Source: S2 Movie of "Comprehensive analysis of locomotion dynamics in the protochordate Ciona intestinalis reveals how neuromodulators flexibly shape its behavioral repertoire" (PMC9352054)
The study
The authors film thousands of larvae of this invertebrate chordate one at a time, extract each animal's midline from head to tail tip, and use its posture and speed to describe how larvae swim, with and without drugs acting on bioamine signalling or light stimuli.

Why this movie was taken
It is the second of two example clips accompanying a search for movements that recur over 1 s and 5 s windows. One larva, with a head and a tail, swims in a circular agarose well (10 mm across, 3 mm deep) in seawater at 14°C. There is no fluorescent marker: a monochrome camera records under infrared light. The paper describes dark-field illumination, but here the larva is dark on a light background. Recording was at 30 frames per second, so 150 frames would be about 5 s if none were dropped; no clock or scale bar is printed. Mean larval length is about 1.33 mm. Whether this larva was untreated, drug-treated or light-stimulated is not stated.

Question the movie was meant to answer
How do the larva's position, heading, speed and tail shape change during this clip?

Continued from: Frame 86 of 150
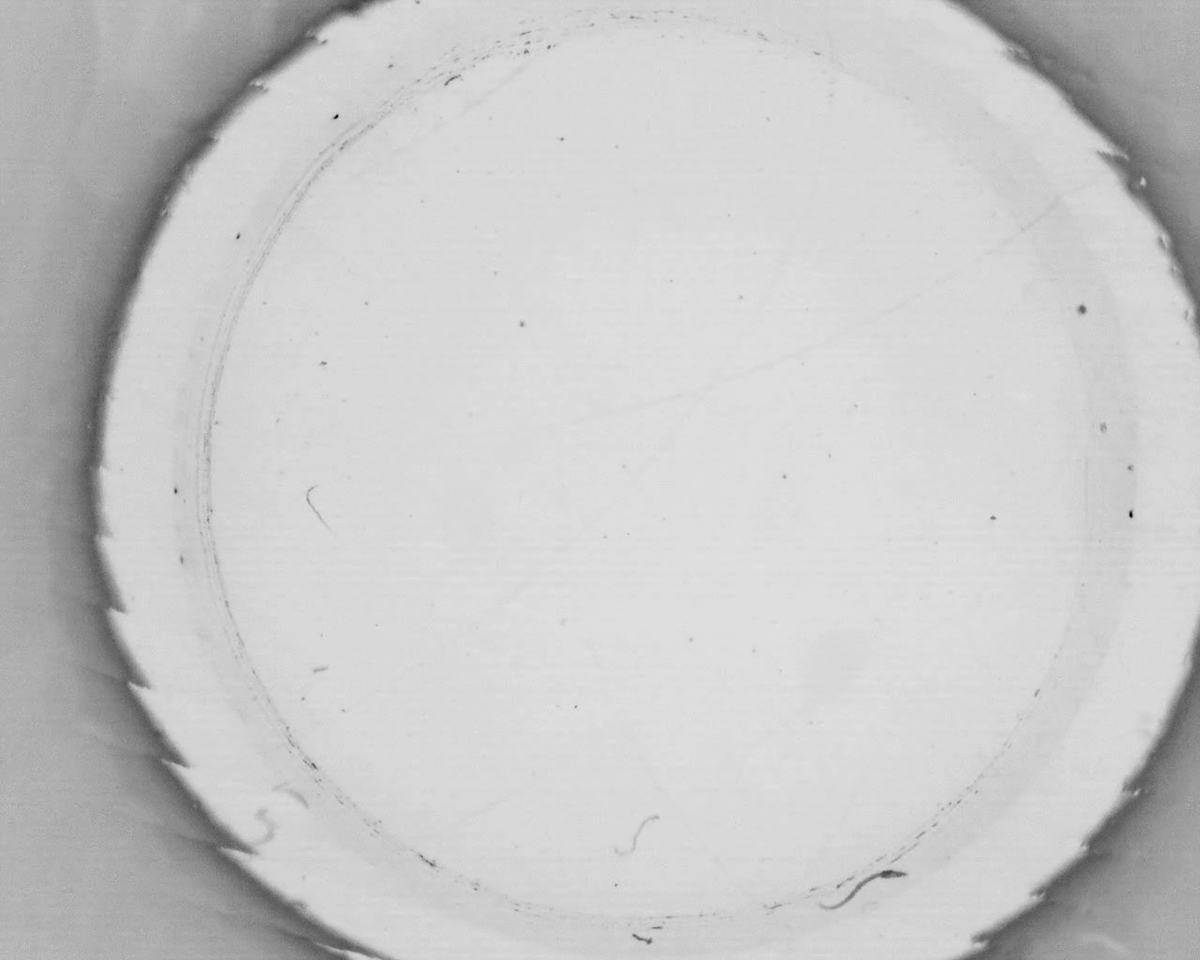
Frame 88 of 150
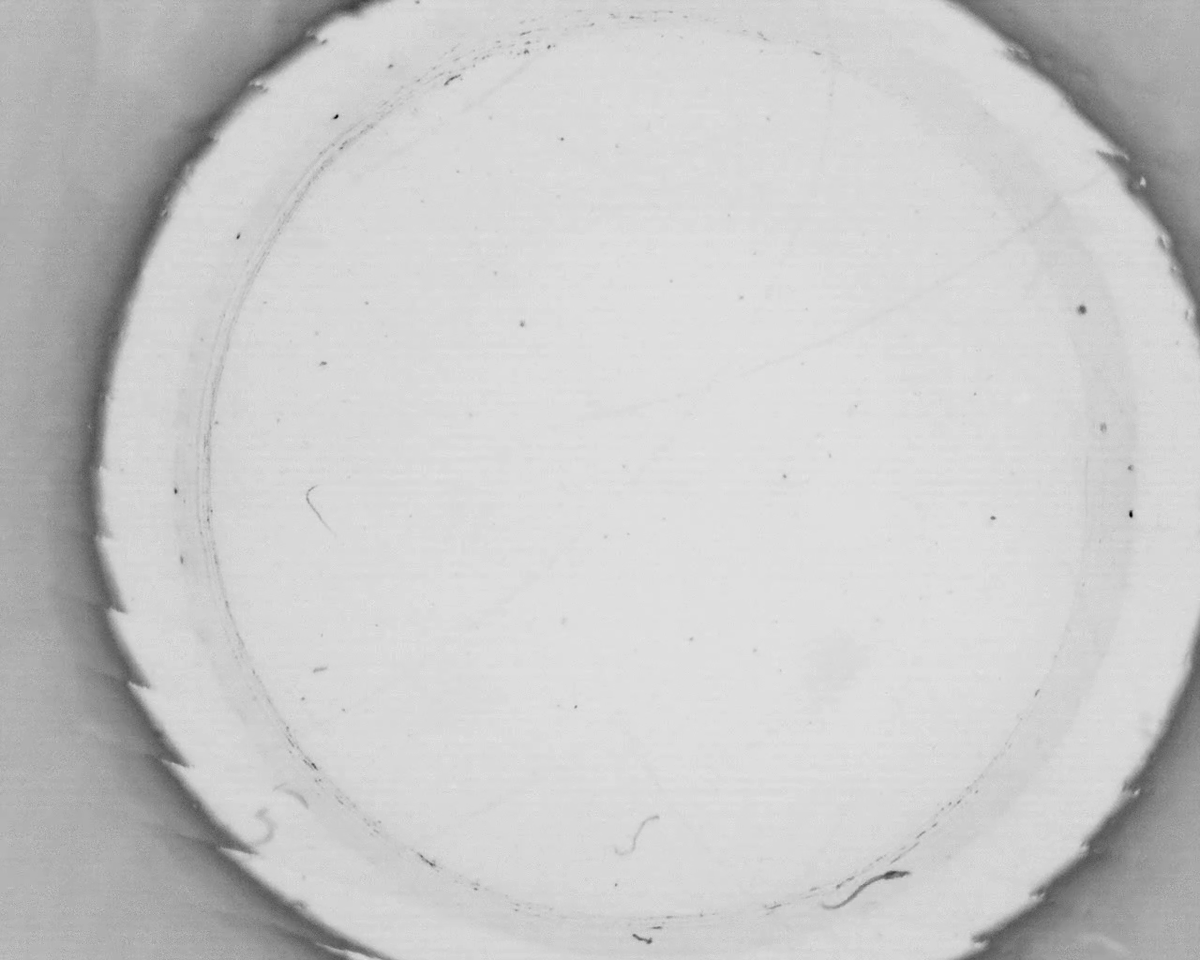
The larva is still beating its tail: contraction passes to the other muscle band and back within two frame steps, about 67 ms. The S-shape gives way to a roughly mirror-image curve, with the tail tip hooked to the other side, then returns slightly shallower. The trunk swings about 25-30 degrees opposite to the tail's bending and mostly back, so this is recoil from each stroke, not steering; the net heading, along the rim, changes little.

If this is one complete cycle, the motor ganglion is driving about 15 beats per second, close to the 12 or so measured in tethered Ciona larvae (PMC2822779). The camera samples only twice per cycle, so a faster rhythm near 45 per second would look similar, but that lies above the 10-40 per second reported for ascidian larvae (PMC2822779). One cycle cannot give a firm rate.

The body gains only about 3% of its length, slower than its average over the preceding 0.6 s. Wall drag or weaker strokes could explain this, but so short an interval cannot separate them.

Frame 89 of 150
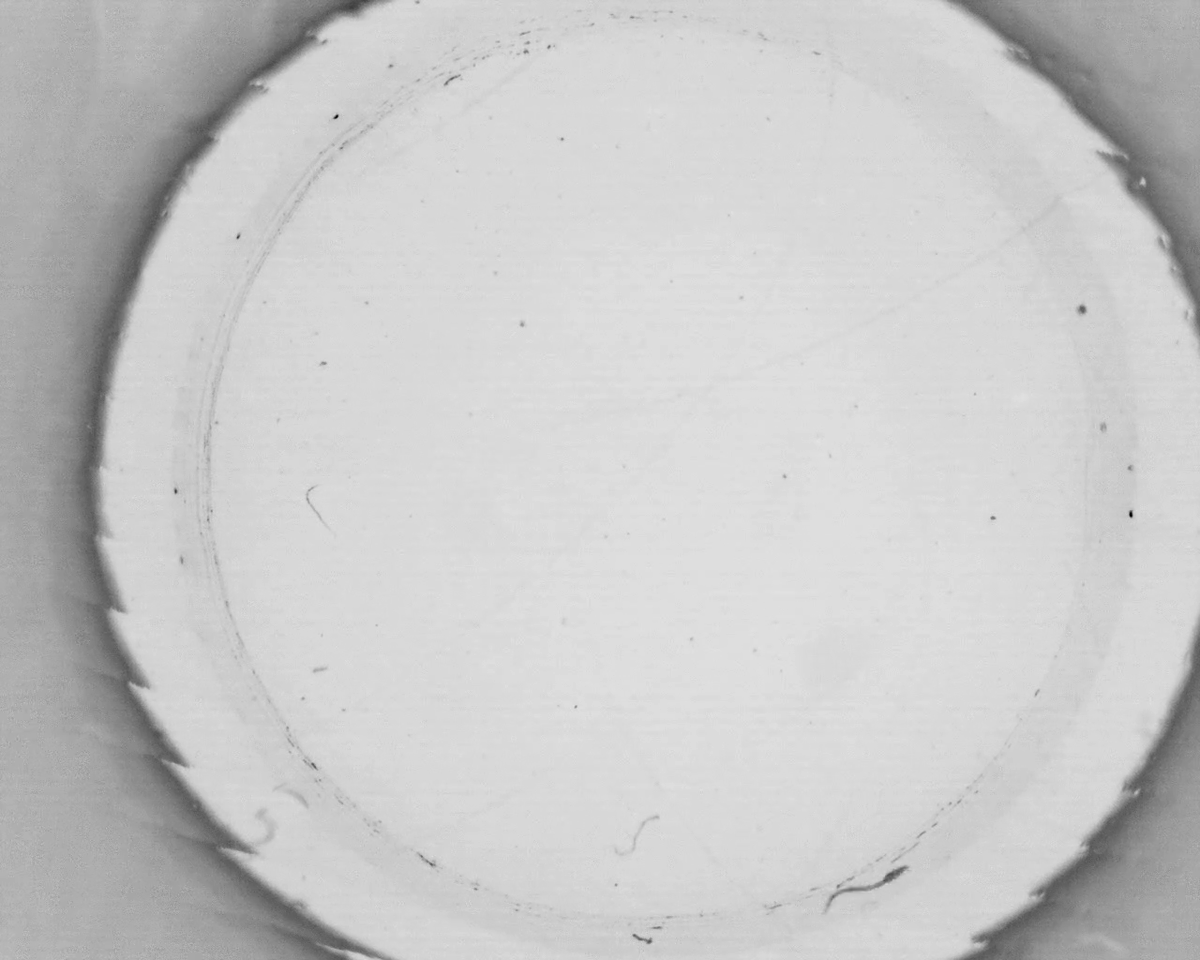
The motor ganglion is still alternating the two muscle bands, and this step adds another half-beat to the cycle in my last note. The S-shape has reversed. The bend behind the trunk, concave toward the outer wall one frame ago, is replaced by one concave toward the well's centre, while the wall-side bend now lies near the tip, which hooks outward. That fits a bend travelling tailward as the opposite muscle contracts behind the trunk, although at nearly two frames per beat a reversal alone cannot prove the direction of travel.

The trunk swings about 25-30 degrees toward the centre, back nearly to its heading two frames earlier, so recoil still explains this better than steering. A shape that alternates at every frame supports a steady rhythm near 15 beats per second, without excluding 45. The larva makes almost no headway in this 33 ms; the half-beat mostly rotates and bends the body, and one step cannot show whether the wall is limiting thrust.

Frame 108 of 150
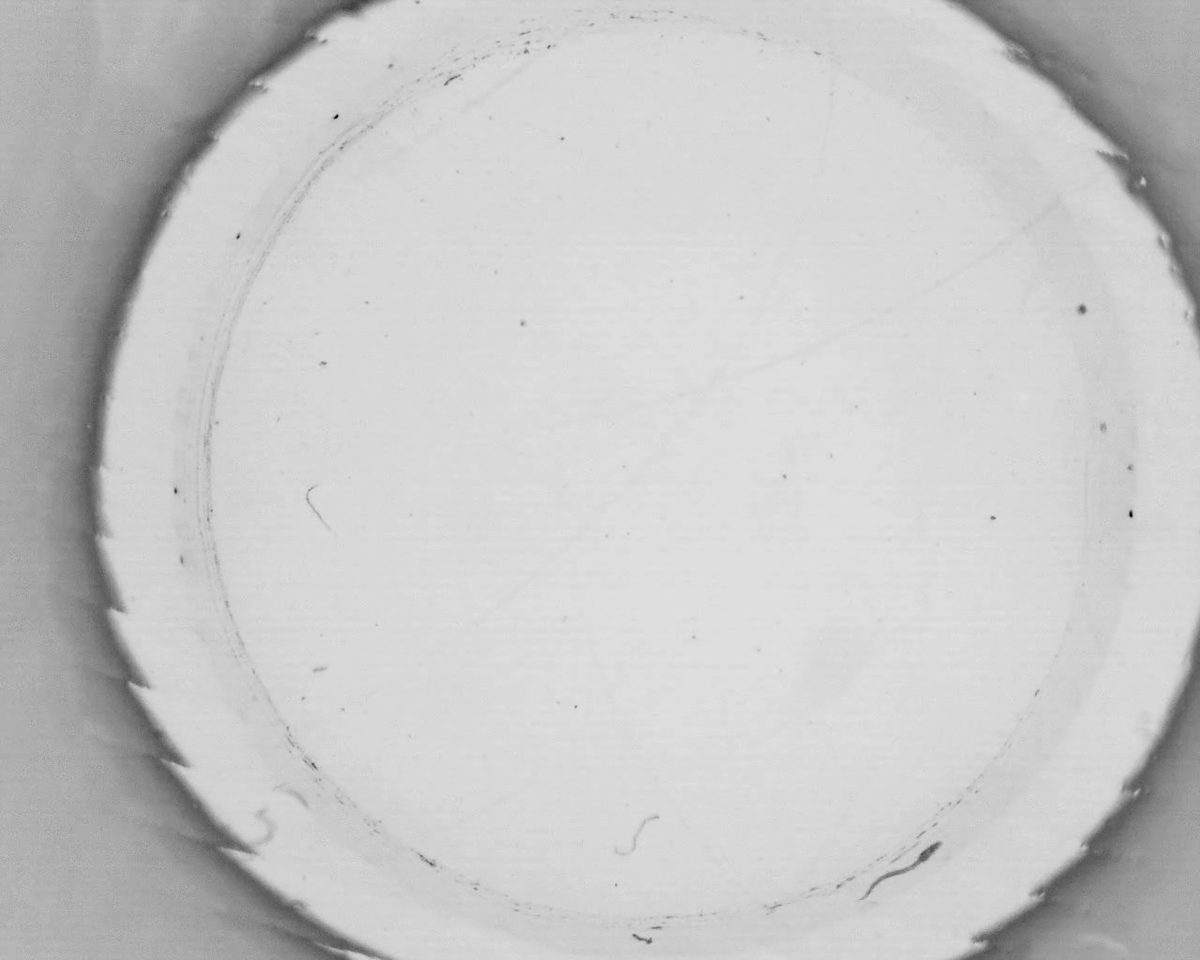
The motor ganglion keeps the swimming rhythm going, but the tail now turns it into little travel. Over about 0.6 s the larva advances only some 0.4 body lengths along the rim, less than half its earlier wall-side rate and far below its open-water speed, so the slow progress is more than a single poor half-beat.

The tail bends have become about a quarter shallower over the interval, so the larva's muscle contractions are probably weaker or shorter. The trunk's swing between strokes falls from 30-35 degrees to only a few about 0.2 s before the end, then recovers to about 20 while the bends stay shallow; sampling different points of the beat probably explains that fading. Shallower bends do not account for the slow travel: the larva was slowest, near 0.5 body lengths per second, while its bends were still deep, and crept up to about 0.8-0.9 as they became shallower. Drag or contact at the wall is therefore a better guess, though neither is visible.

The body axis follows the rim's curve with only a small net turn, so strokes on the two sides roughly cancel. Wall guidance or slight left-right bias could provide that turn.

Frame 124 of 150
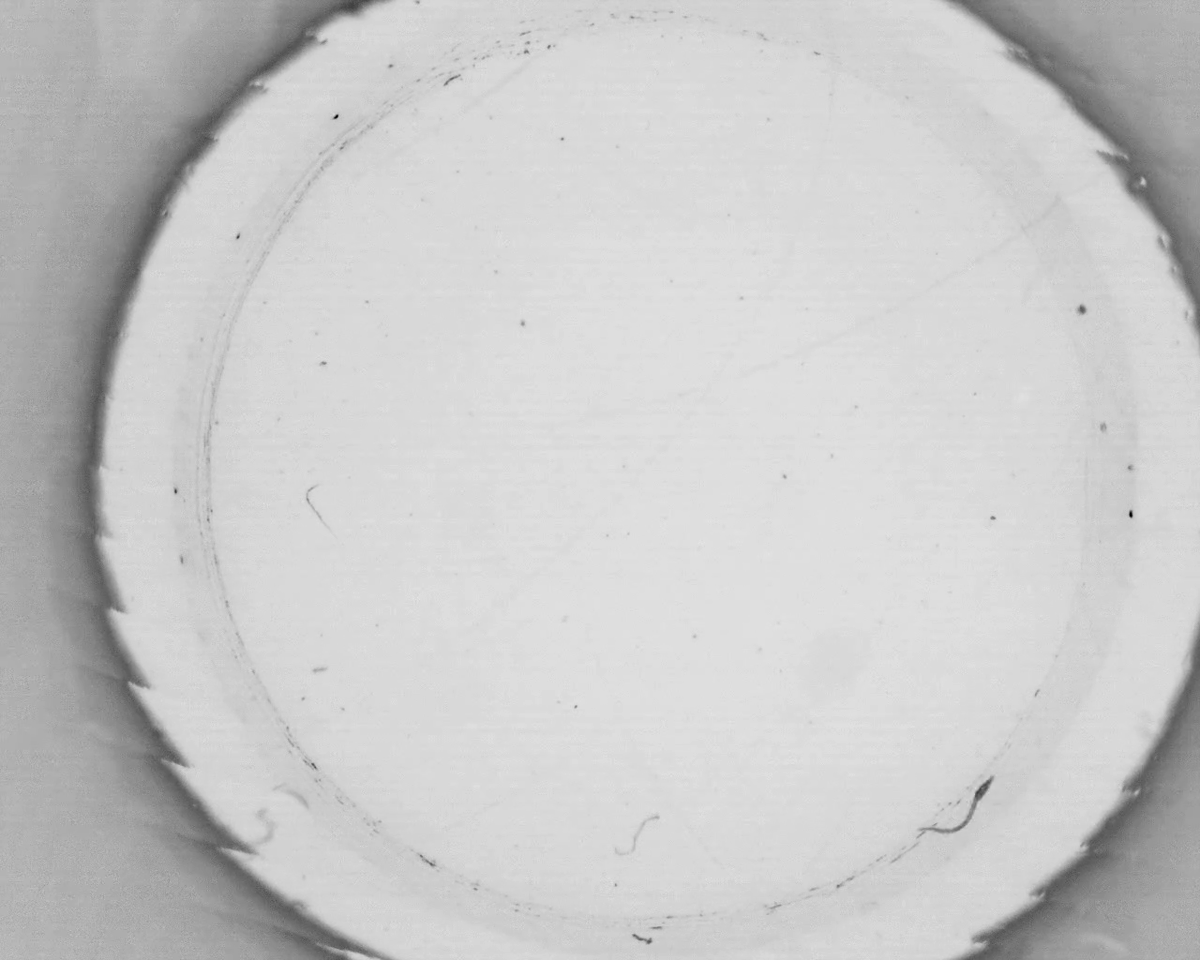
The larva now travels faster beside the rim, about 0.8 body lengths in 0.5 s or 1.5 per second, more than twice its previous rate but still below its open-water speed. The speed returns before the bends deepen. In the first half of the interval the tail bends are as shallow as at frame 108 or shallower, yet the larva already covers about 0.4 body lengths. They then deepen on both sides by roughly half, which suggests stronger or longer contraction of both muscle bands and makes winding down of the bout unlikely, but the second half adds only about the same distance. Stronger drive is therefore probably not the main reason for the faster travel.

At the deepest strokes the wall-side muscle band hooks the tail and the centre-side band reverses it one frame later. The trunk swings by 50-60 degrees between those postures, mainly as recoil, while the body's path still follows the rim. Less drag from the wall, or release from contact with it, could explain the gain, though the snout stays about equally far past the edge line while the larva speeds up. Because progress improves while the larva remains beside the rim, proximity to the wall alone cannot explain the earlier slowing.

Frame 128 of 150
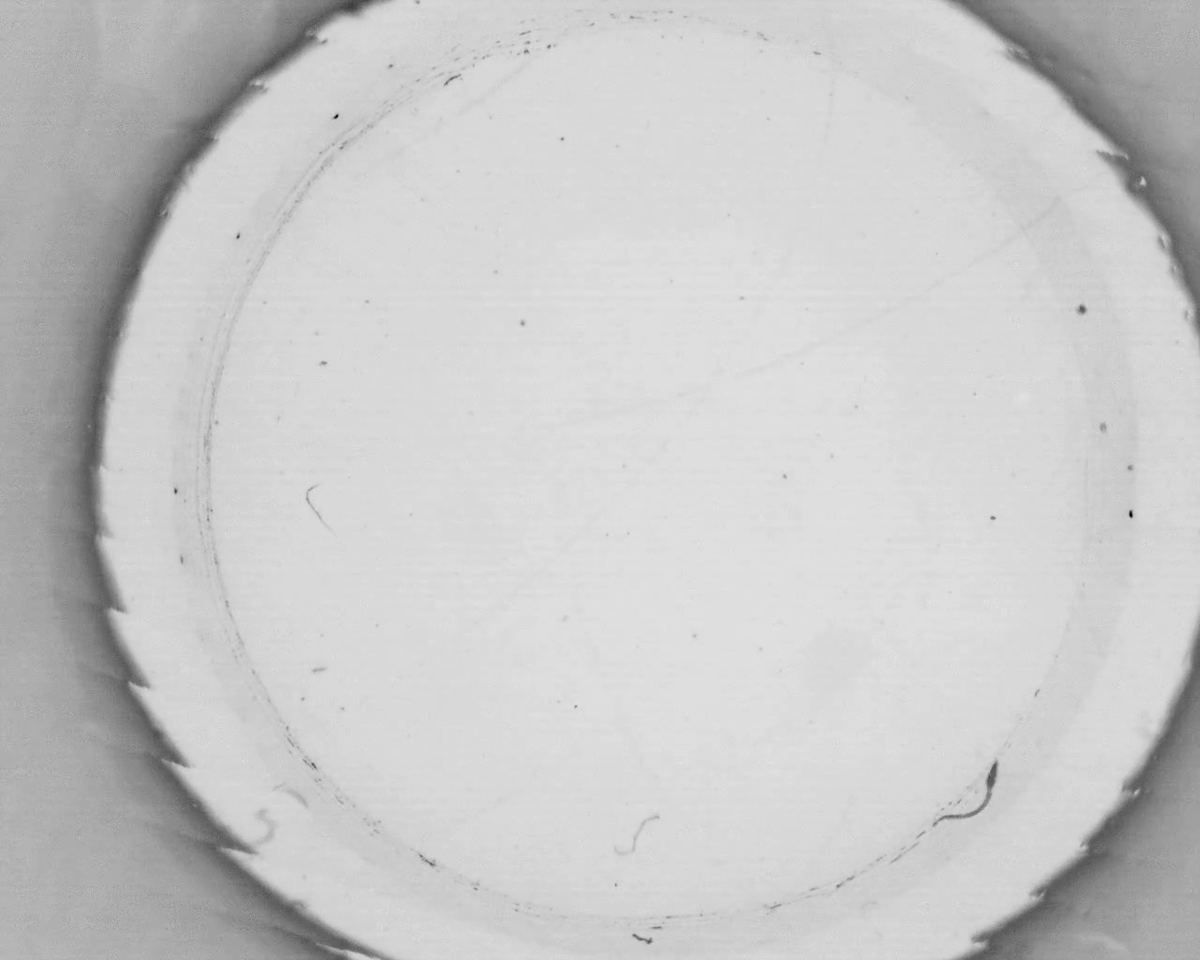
The motor ganglion keeps the two muscle bands alternating at an even pace, carrying the larva roughly 0.15-0.2 body lengths along the rim in 133 ms, close to its average since frame 108. Centre-side and wall-side bends swap at every frame for two cycles, which strengthens the case for about 15 beats per second, though sampling alone still cannot exclude a multiple such as 45.

The trunk recoils with each swap. Its swing toward the wall hardly changes, while its swing toward the centre grows, and total swing rises from about 30 to 55 degrees. The tail bends themselves, judged along the whole tail, do not deepen over these frames, so the growing swing is not good evidence that the centre-side muscle is contracting more strongly. At two frames per beat, a small mismatch between beat and camera samples a slowly shifting phase and can imitate growing strokes. A small real bias that helps the larva follow the curving rim remains possible.

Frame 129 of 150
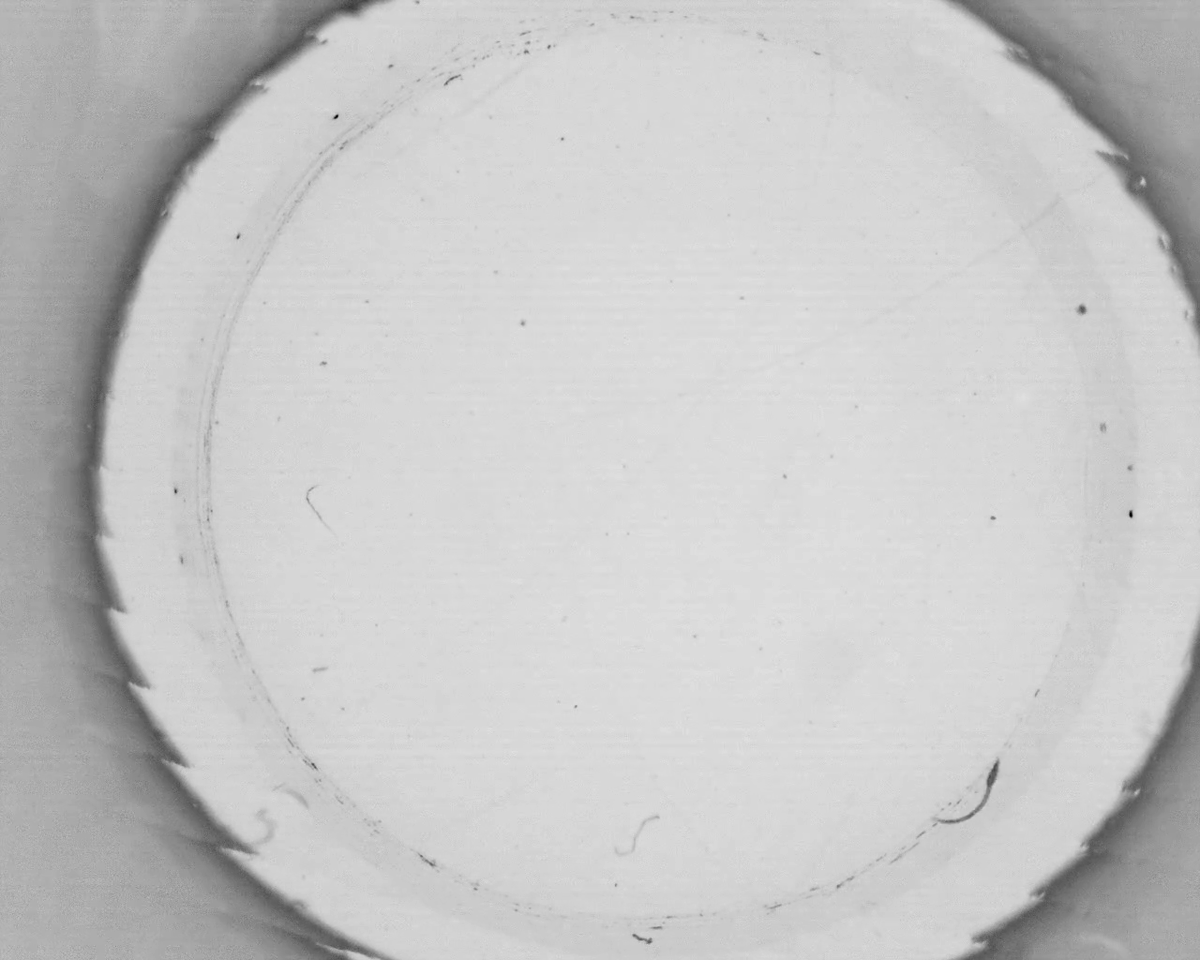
The larva's tail has broken the strict frame-by-frame alternation: the centre-side muscle band keeps the front of the tail bent toward the well's centre for a second frame, where a reversed bend was expected. The opposite bend near the tip has gone, leaving one smooth C-shape. The bend at the tip may have run off the end as the centre-side bend spread tailward, with no new wall-side bend forming behind the trunk.

The trunk turns only about 5-10 degrees, toward the wall, and the snout barely advances, which fits the lack of a strong opposing stroke. The motor ganglion may have delayed or skipped the wall-side contraction, either as a brief hesitation or as the bout ends. The C-shape recalls the opening rest, but one frame cannot show that the larva has stopped. A changed beat rate or uneven frame timing could also break the alternation.

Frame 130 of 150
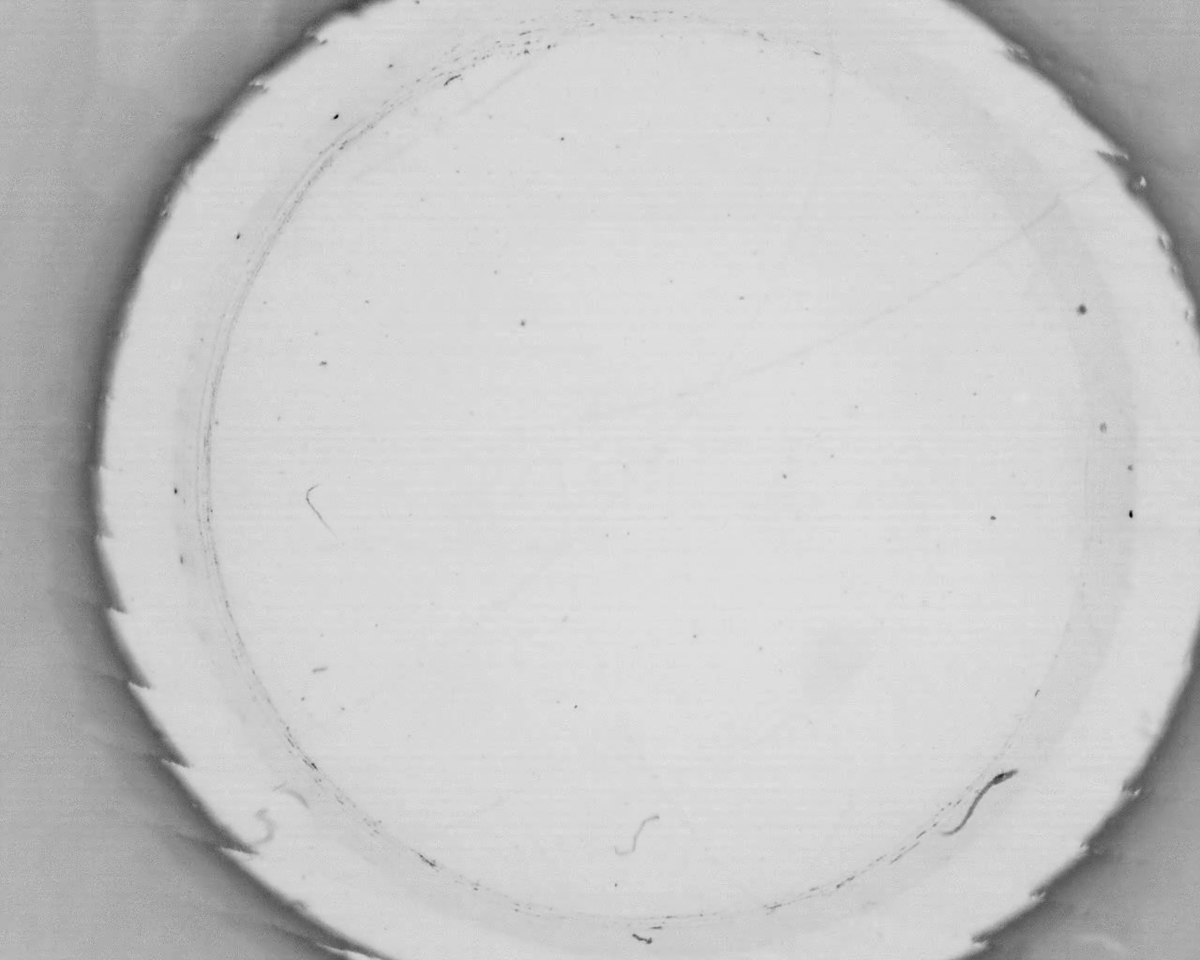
The motor ganglion is still driving the swimming bout: contraction by the wall-side muscle band, which seemed to be missing one frame ago, has now arrived. The front of the tail is concave toward the wall, while the centre-side bend that filled the whole C-shape survives only near the tip. This fits that bend running tailward as the opposite muscle contracts behind the trunk.

The trunk swings about 45-50 degrees toward the wall, large but probably mostly recoil, since the body gains little along the rim and shifts slightly wallward. One posture cannot rule out some steering.

The C-shape was therefore a moment within the beat, not the start of rest, which corrects the possible ending I raised at frame 129. The wall-side contraction was probably late and not absent. A brief neural delay, a beat slightly out of step with the camera, or uneven frame timing could each explain the extra centre-side frame.

